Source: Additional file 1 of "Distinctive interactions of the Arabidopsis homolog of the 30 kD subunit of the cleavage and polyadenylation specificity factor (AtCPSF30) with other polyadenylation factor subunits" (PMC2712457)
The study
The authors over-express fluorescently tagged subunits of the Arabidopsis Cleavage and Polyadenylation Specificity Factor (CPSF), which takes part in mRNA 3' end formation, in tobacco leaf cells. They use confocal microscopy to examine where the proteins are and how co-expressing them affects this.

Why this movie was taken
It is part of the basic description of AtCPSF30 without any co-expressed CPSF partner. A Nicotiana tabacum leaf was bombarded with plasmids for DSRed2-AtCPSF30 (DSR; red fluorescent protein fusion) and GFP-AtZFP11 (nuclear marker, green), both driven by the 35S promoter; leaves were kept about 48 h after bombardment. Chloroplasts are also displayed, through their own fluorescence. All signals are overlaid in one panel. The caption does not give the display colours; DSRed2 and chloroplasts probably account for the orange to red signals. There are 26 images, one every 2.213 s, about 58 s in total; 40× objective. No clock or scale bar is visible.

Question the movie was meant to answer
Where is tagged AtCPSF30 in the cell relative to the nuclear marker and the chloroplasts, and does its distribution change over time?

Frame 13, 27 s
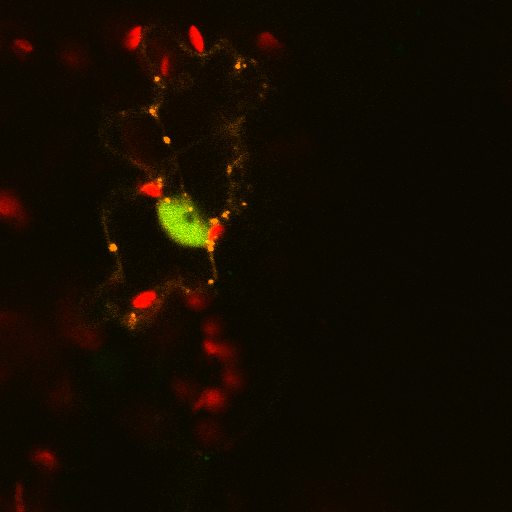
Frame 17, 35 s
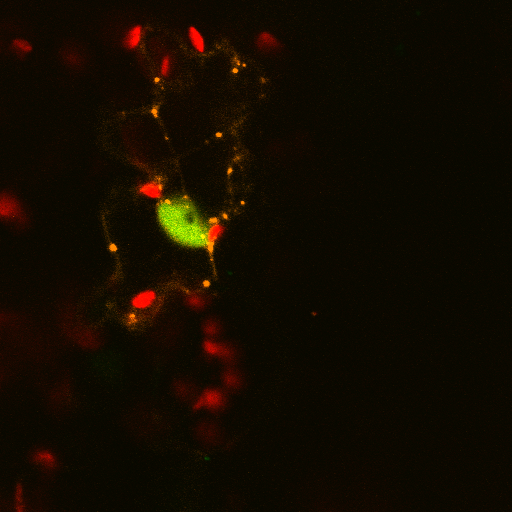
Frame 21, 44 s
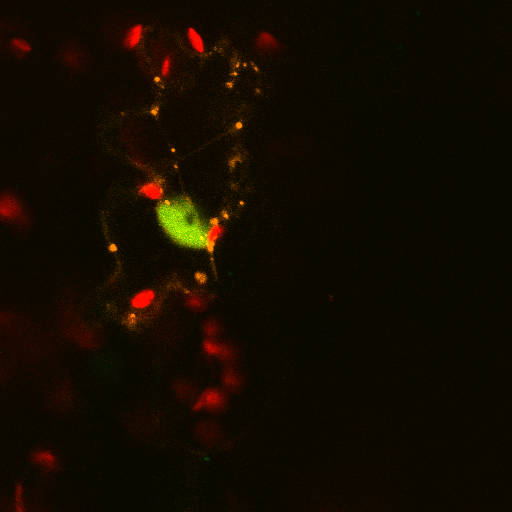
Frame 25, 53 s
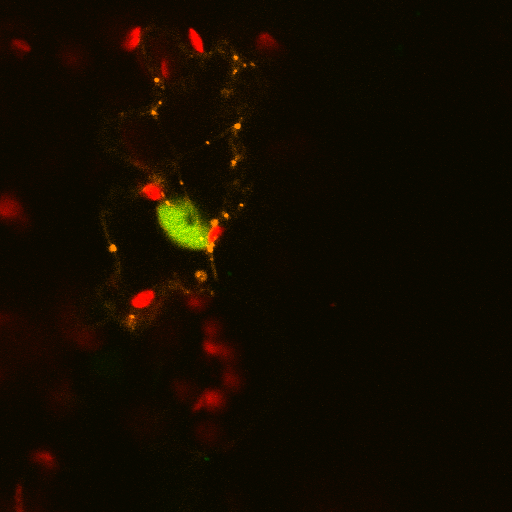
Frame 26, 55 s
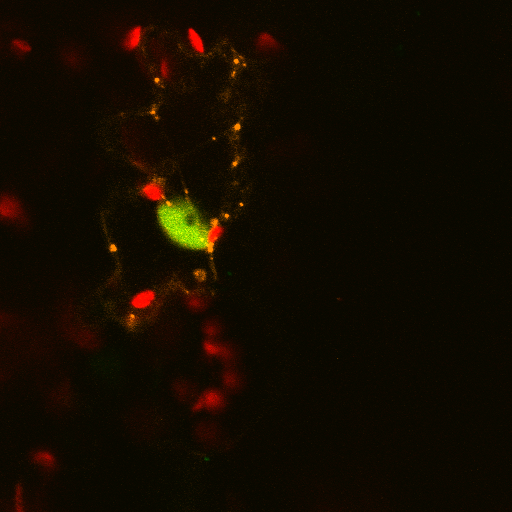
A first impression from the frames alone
A compact AtCPSF30 body leaves its strand sideways and abruptly becomes broad, mottled and rim-bright. The frames show a compact body at the strand tip moving outward and then off to the side, while the strand stays visible without it. Between frames 19 and 20 the body becomes wider and granular, with a dimmer centre, and it keeps this form to the end. Earlier notes record a lower peak but higher total signal, which simple defocus of a small sphere does not readily give. Inference: AtCPSF30 could coat an organelle or vesicle, form a shell-like condensate, or form a cluster that rotates or opens on reaching the cortical cytoplasm. A rim-bright form would argue against a solid aggregate. The main alternatives are movement in depth to a wider section, or replacement by another body.

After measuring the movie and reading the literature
A moving protein clump shows a lobed interior
One bright cytoplasmic clump of an overproduced RNA-processing protein drifts off a thin strand of cytoplasm and, within about two seconds, looks wider, dimmer and lobed, probably because the microscope is then slicing a different part of an uneven clump; there is no evidence that it became a hollow shell.

The deciding tests, a z-stack and unsaturated images, do not exist for this cell, so the cause of the change is untested; what follows separates what is seen from what is inferred. There is one such event, in one body of 8 large ones, in one cell.

Seen: a bright DSRed2-AtCPSF30 body at the tip of a cytoplasmic strand moves outward, leaves the strand sideways, and between frames 19 and 20 jumps 6.3 px and becomes wider and dimmer (area 54 to 80 px, clipped pixels 25 to 5). The image does not shift, no frame repeats, and neighbouring signals hold steady. The mottling persists between frames (mean r 0.61) more than noise on a smooth round disc (0.11) or an elongated one (0.35). The averaged image has two unequal lobes and a notch, although a second lobe is picked out in only 1 of 7 single frames.

Not seen: a bright rim. The mean radial profile is flat. Nor is a rise in total signal shown, since the compact form is clipped by the display and its clipped total in frames 1-3 already matches the later form.

Inferred: an uneven clump passing through one focal plane in depth (60%). The compact disc shrinks in frames 11-14, then widens steadily from 5.2 to 8.3 px before reaching 10.1 px in frame 20. A second body, at the nuclear edge, goes the other way, from broad and mottled in frames 1-2 to compact by frames 5-6. Against this, the other six large bodies show no switch, the jump coincides with the change, and little in-plane turning is measured afterwards. Replacement by another body remains possible (18%), as does true unpacking (12%); a coated organelle or shell is unlikely (6%), and plain defocus of a small sphere fits poorly (4%).

All seven figures were viewed. The paper reports that the foci move and coincide with ER and with the P-body protein Dcp2, and concedes that over-expression may cause them. Its stills include a lobed Dcp2 cluster (Fig. 1K) and a large mottled mass of the m4 mutant (Fig. 3D). No change of form is described in the passages read. The nearest dynamic precedent opened, Arabidopsis DCP1 droplets at the plasma membrane, differs in cell type and course.

What is left as new is small: at least one clump is internally uneven. It does not show a shell or a change of state.

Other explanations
1. Replacement by a different body: 18%. For: largest step of the track coincides with the change; the new position is background in frames 17-18 (13.9, 14.9). Against: needs two simultaneous events; widening leads into the change; only one body is seen nearby before or after.
2. Physical opening or spreading of a cluster or condensate: 12%. For: abrupt; lasts to the end; for frame 19 against 20 the clip-aware totals are similar (5,900-6,800 vs 7,400-7,900), which allows redistribution. Against: the nuclear-edge body changes the other way; widening began earlier; contact with the cortex is not seen.
3. Coated organelle or vesicle, or hollow condensate: 6%. For: nuclear-edge body looks arc-shaped in frames 18-19. Against: flat, lopsided profile, no complete rim.
4. Plain defocus of a small uniform sphere: 4%. For: the edge softens from 2.25 to 2.9 px. Against: persistent notch; the model gives 93, 86, 71, 55, 39, 24 against about 83, 83, 81, 73, 59, 36 observed, though the best fit hit the amplitude limit of the grid, so it is not strictly excluded. Another body, starting at (182,160), goes from clipped fraction 0.53 to 0 without its area exceeding 56 px, so loss of brightness need not widen a body.
5. Stage jump, duplicate frame or pure noise: excluded by checks. Display clipping exaggerates the contrast between the two forms.

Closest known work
Nearest opened: PMC2712457 (source): same foci, their mobility and P-body/ER association, and stills with lobed clusters. Left as new: only the within-body change of appearance in one body (and its reverse in one other).
PMC10152145 (EMBO J 2023, passages opened): Arabidopsis DCP1 P-body droplets stall and fuse at the plasma membrane, become more stable, lose signal and 'may diffuse to form 2D domains'. Same: a P-body-type body altering near the cell surface. Different: root cells, TIRF, DCP1, signal loss rather than a wider lobed section.
Not opened, search openings only: PMC6915754, distinct protein clusters within one Drosophila polar granule; PMC10870063, coacervates turning vesicle-like in vitro; PMC5342341, tetrameric DsRed aggregates in mouse organs.
Nine searches; none returned a report of AtCPSF30 bodies changing form. Only the openly licensed PubMed Central titles and abstracts were searchable.

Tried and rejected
Duplicate frames and global shift: none. Noise as sole cause of mottling: rejected against simulated controls. The earlier 90-degree-rotation control (-0.19 +/- 0.39) is dropped as the main test because an elongated object gives negative values under rotation. A patch control at the nuclear border gave r 0.89 +/- 0.20; those patches include fixed nuclear edge structure, so it is a poor null and was replaced by a check, but it is reported here as it does not favour the claim. Rim-bright shell: not seen. Total-signal argument: invalid because of clipping. Uniform-sphere defocus: poor fit, grid limit reached. Lobe counting by local maxima found a second lobe in 1 of 7 frames, so two lobes rest on the averaged image and the pattern correlation. The stationary control fit in a check used wrong coordinates; corrected, that body keeps the same clipped profile in the 6 frames sampled, 1 to 26. In a check the lower-left cluster was mostly outside the crop and is not used. A plane-removed correlation of 0.79-0.96 for the nuclear-edge body is not used as proof of texture, because the fixed surroundings contribute.

